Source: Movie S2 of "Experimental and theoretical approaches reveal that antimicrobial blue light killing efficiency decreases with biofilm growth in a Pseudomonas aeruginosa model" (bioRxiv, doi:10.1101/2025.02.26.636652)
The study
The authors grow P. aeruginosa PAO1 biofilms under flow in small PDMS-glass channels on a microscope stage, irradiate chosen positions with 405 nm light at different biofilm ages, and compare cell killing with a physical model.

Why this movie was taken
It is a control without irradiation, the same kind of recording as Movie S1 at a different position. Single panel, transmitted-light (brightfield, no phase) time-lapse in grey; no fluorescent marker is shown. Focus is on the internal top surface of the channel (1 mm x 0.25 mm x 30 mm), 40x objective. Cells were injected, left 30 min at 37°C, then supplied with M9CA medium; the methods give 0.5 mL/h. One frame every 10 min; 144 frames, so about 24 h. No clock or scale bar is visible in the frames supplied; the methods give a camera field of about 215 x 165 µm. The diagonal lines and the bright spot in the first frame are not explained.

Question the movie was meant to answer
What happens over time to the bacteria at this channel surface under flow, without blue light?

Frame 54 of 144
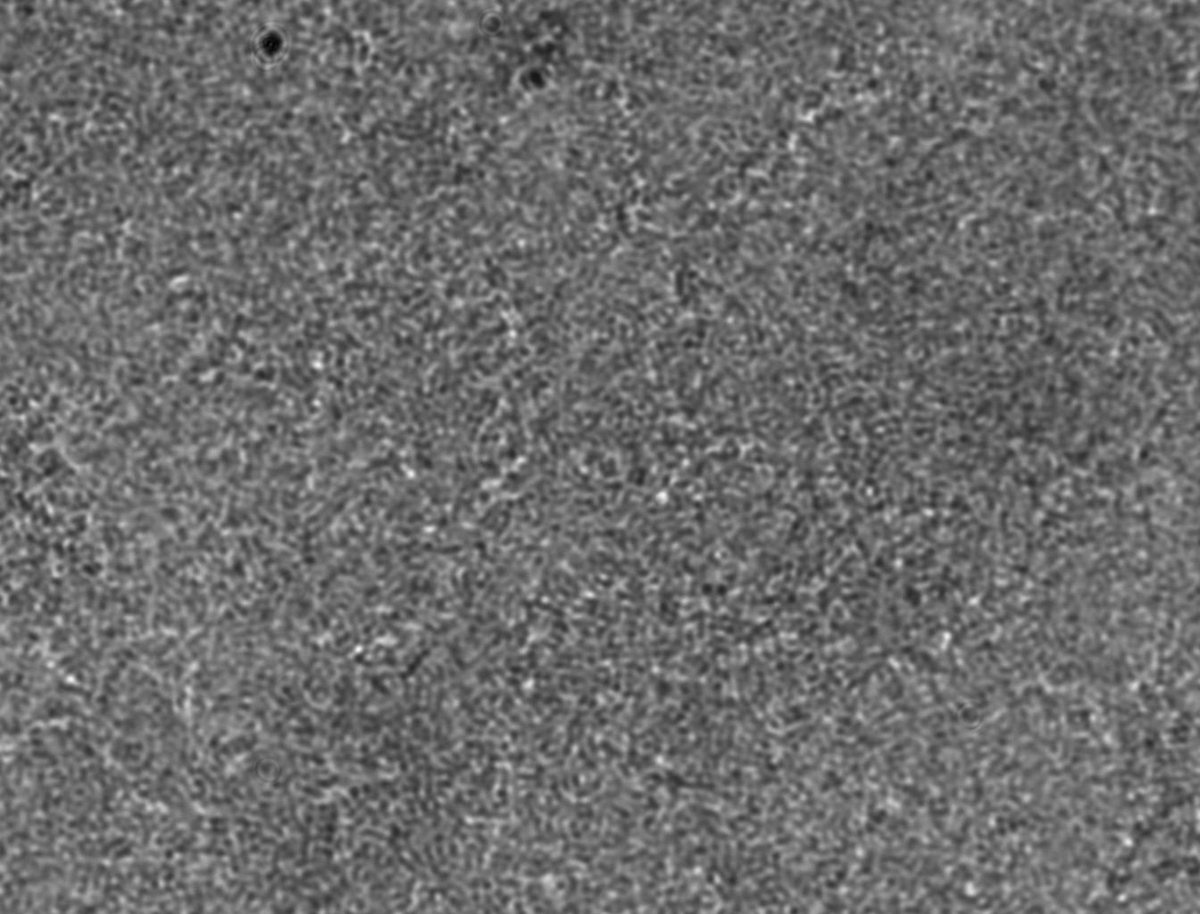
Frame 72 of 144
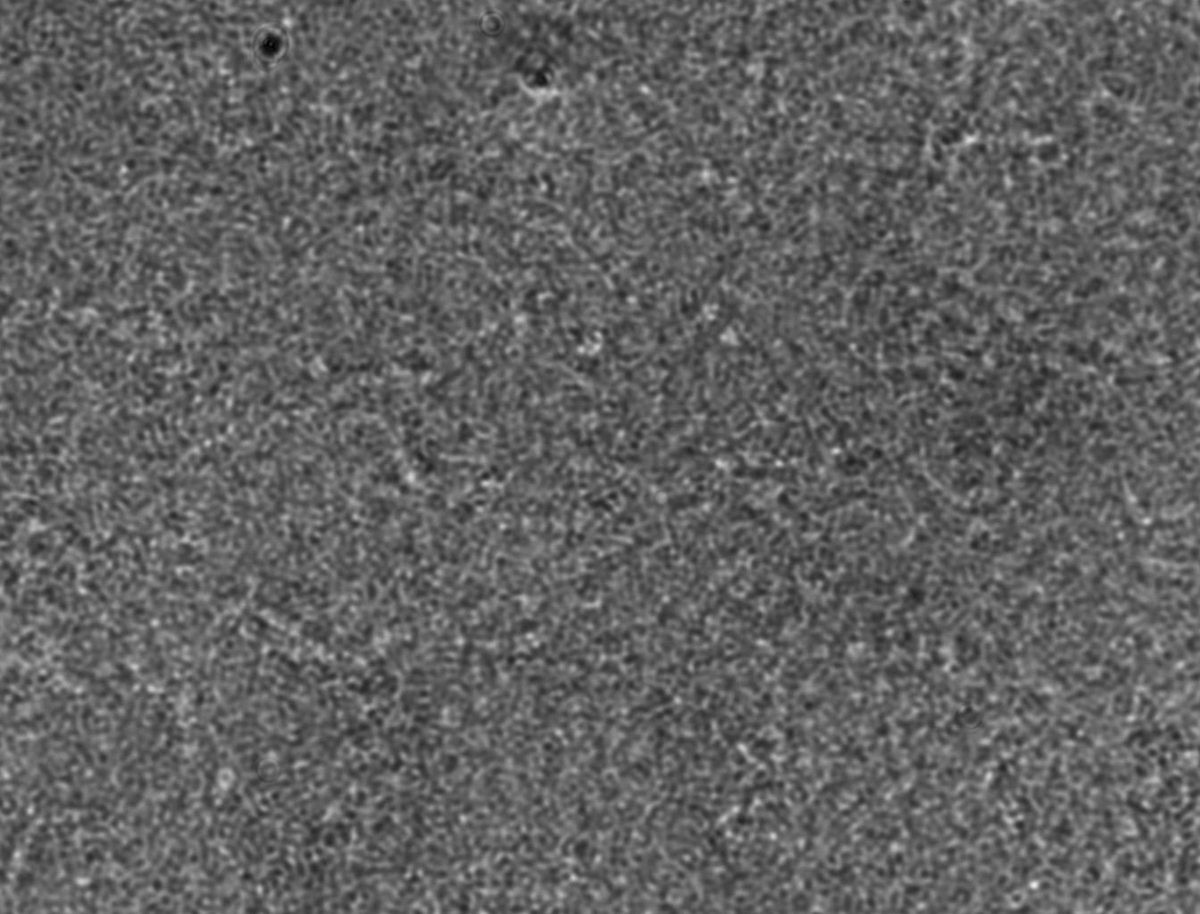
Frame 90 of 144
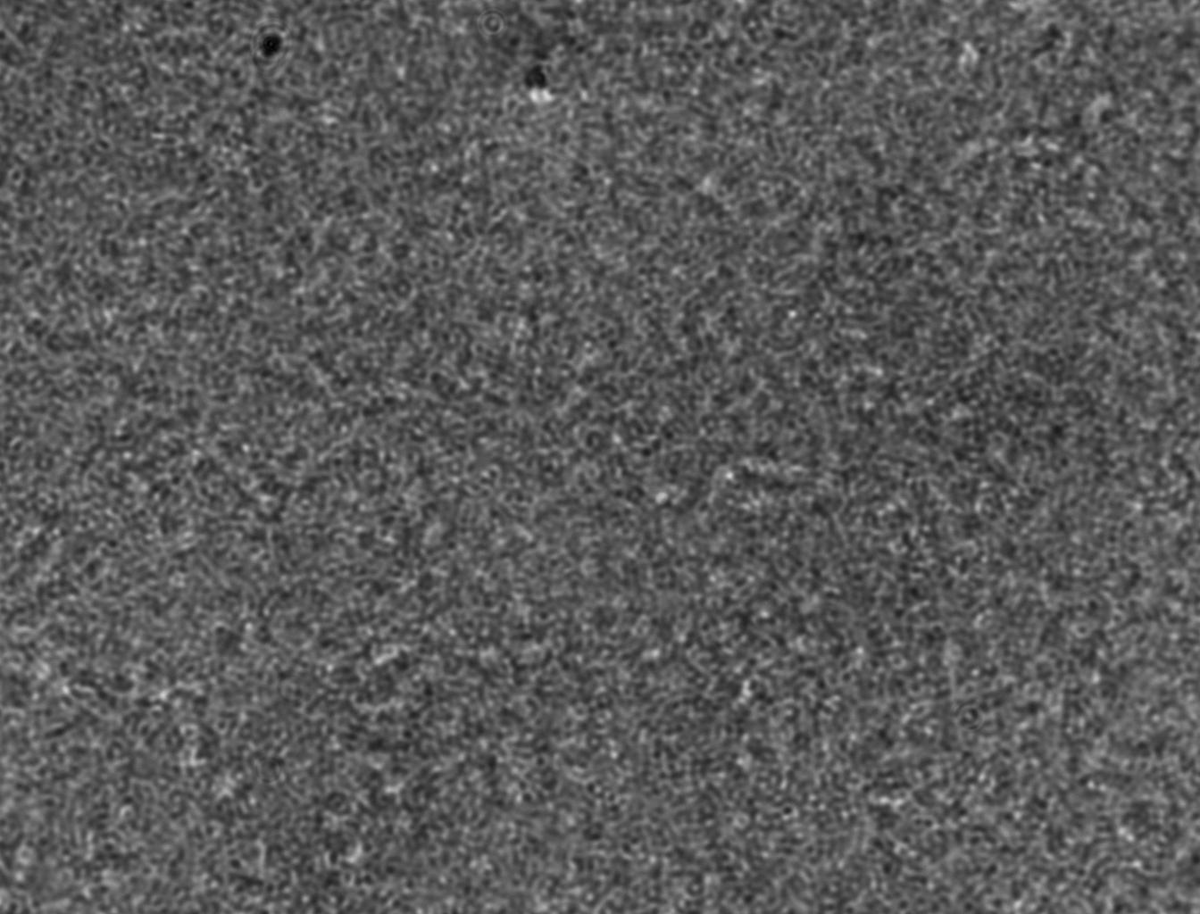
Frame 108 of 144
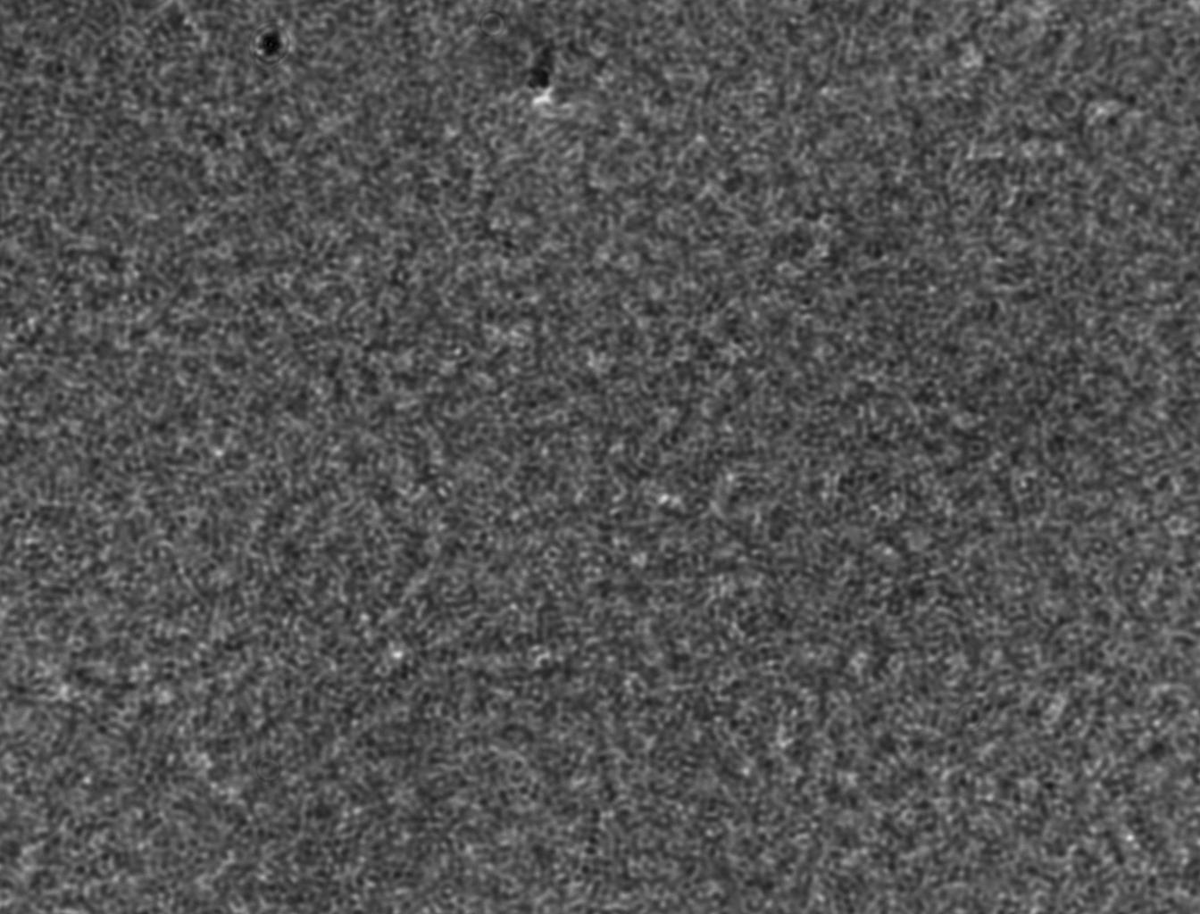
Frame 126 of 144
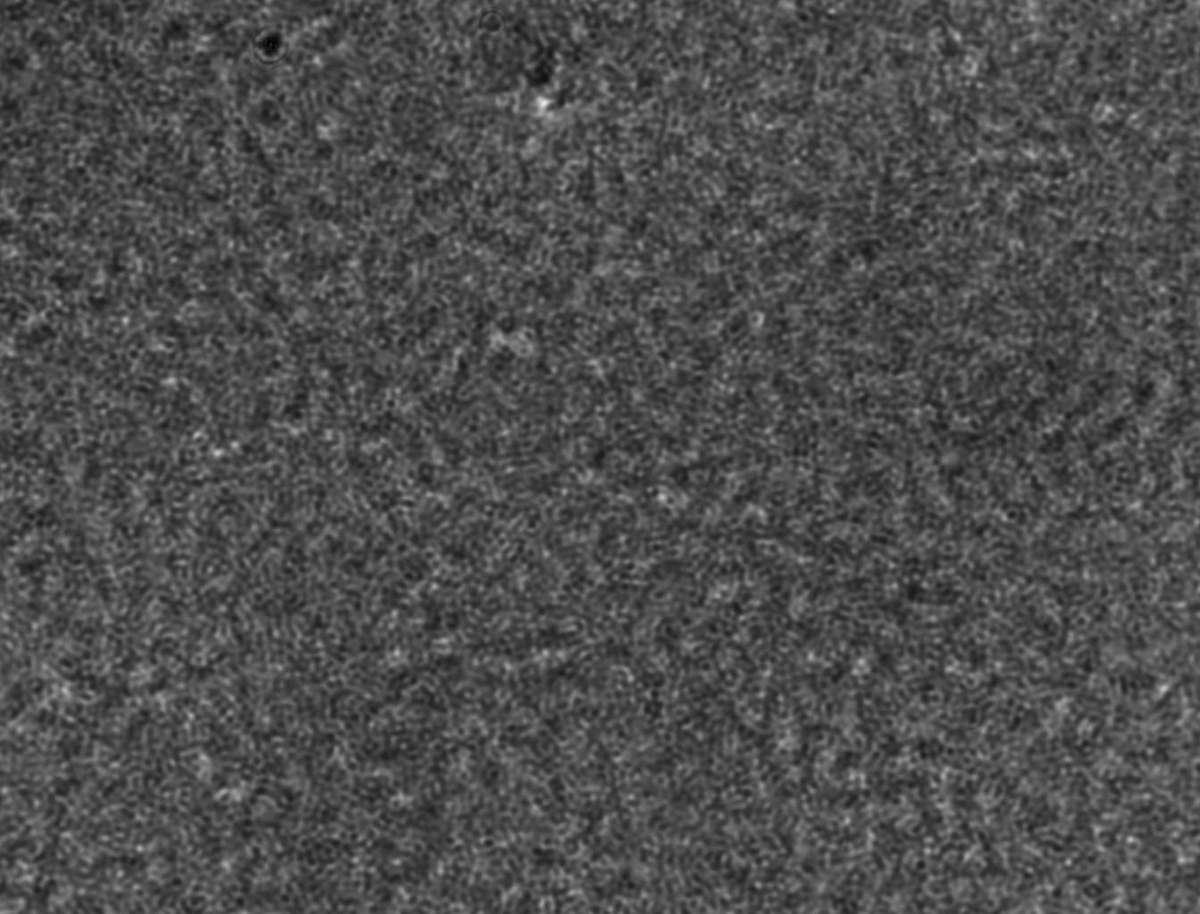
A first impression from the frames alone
Motion arrests throughout the biofilm while biomass keeps rising, so new growth may occur above a frozen base. According to the notes, pattern carry-over per 10 min rises from about a fifth to a quarter at frames 36-42 to about 70% at frame 126, everywhere at once, while light transmission keeps falling. If cells at the focal plane still divided often, their pattern could not persist for hours. Inference: the focal layer is nearly non-growing and growth occurs in layers out of focus. That would matter for blue-light killing, because the first-lit and last-lit layers would differ in physiology. Matrix, jamming or reduced motility could cause the arrest. Overall contrast also falls, which can bias correlation measures.

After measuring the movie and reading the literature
Ageing biofilm rearranges more slowly, not frozen
In two of two films, the brightfield texture of a thickening bacterial film changes more and more slowly but never freezes, and it shifts by micrometres relative to the wall it grows on; whether slower growth causes this was not testable.

The decisive tests, a z-stack, cell tracking or a growth reporter, cannot be run on these files, so cause and depth stay untested. What can be tested is the image: the rise in persistence is real in 2 of 2 movies, but 'frozen base' is not supported.

Raw frame-to-frame correlation swings from 0.67 to 0.02 within three frames because the stage returns to slightly different places. After registration it rises smoothly from about 0.2 at frames 38-42 to 0.67 at the end, and to about 0.6 in Movie S1. When the stage jumps 14 px the pattern goes with it, so it belongs to the sample, and contrast relative to brightness is flat.

The film is not frozen. Late correlation is 0.40 after 2 h, 0.21 after 4 h and 0.04 after 12 h; coarser texture lasts longer. Nor does the texture stay with the wall. Early wall marks are recovered in place in 6 of 6 later windows, while the pattern shifts up to 43 px, about 7.7 um, against them; other step sizes give 36-40 px in the image. S1 shifts mainly the other way, by an uncertain 6-13 px. In 3 of 3 mid-movie windows a wall-fixed texture of 2% of variance would have been seen and was not. Two other windows were undecided, one of them late, so a late or out-of-focus static layer remains possible.

Why does the texture slow? Growth per unit biomass falls from 0.27 to 0.04 per hour, as the paper's constant biomass gain after 10 h implies, and division that is rarer on average should by itself slow rearrangement (inference). But my test of that link is mixed: decay time times growth is 0.15-0.21 in only 9 of 15 separate windows, and after removing the shared time trend the correlations are 0.40 and 0.10. I give it 45%; stiffening, jamming or lost motility get 35%, the frozen ceiling layer 10%.

The shift may be sideways creep, or outward motion seen under slanted light. It follows optical density closely (r = 0.997), but time nearly as well (0.989), and the rates agree only at 0.55.

The paper reports neither persistence nor shift. Slow growth in older P. aeruginosa biofilm is established (PMC2998477). The shift against the wall, in two positions without a control, is what is left as possibly new.

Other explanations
1. Frozen layer at the ceiling with growth above (first reader): about 10%. For: layered growth is known in P. aeruginosa; coarse texture lasts hours. Against: the persistent pattern moves 36-43 px. Test run with a positive control: in 3 of 3 four-hour windows (66-90, 72-96, 78-102) correlation at the wall position is 0.001-0.007, whereas an injected wall-fixed texture of 2% of variance gives 0.015-0.021. In that fine band the moving pattern itself keeps only 0.024-0.031. Exceptions: window 96-132 peaks 2 px from the wall (0.043) and 60-120 is undecided (0.009); a late or out-of-focus static layer is not excluded.
2. Stiffening, jamming or loss of motility independent of growth: about 35%. For: weak differenced correlation with growth leaves ample room. Against: nothing decisive; untested.
3. Artefact (camera-fixed pattern, noise, contrast): under 5%.
4. Other optical causes, such as a changing mix of depths in brightfield as the film thickens: about 5-10%, untested.
For the shift only: a focus drift should move wall and film images alike (inference). One constant light tilt predicts one direction, but the two movies shift oppositely; a tilt differing by position remains possible.

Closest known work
Nearest opened: PMC2998477, P. aeruginosa drip-flow biofilms at three days; average specific growth about 0.08/h, active layer beside the oxygen source, non-growing remainder. Same: slow growth in older biofilm. Differs: transcriptome and GFP band, no motion. PMC5389662 (passages): same laboratory's channel device, density growth and oxygen control; no texture persistence in the passages read. PMC8352988 (passages): simulated viscoelastic biofilm migrating in shear flow. PMC8599862 (abstract opening only): growth-driven reorientation in V. cholerae. Left as new: the measured wall-relative shift and the lengthening texture lifetime in this system; not found in eight searches, which is a limited search.

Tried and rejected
Unregistered correlation (stage jumps). Camera-fixed pattern and contrast loss as causes. My own stronger claim that renewal scales with growth: narrowed, since only 9 of 15 windows agree and differenced correlations are 0.40 and 0.10. In S1, frames 88-94, the product drops to 0.07. A script that returned no output was replaced. Debris centroid is noisy by a few px. Direct long-lag shifts sum to about 33 px against 39 summed frame by frame; shorter steps give 35.7-39.5. Tile displacements before frame 60 are too noisy; at frames 100-120 all 24 of 24 tiles move the same way, 2.3-6.7 px. Static-layer search undecided in windows 96-132 and 60-120.

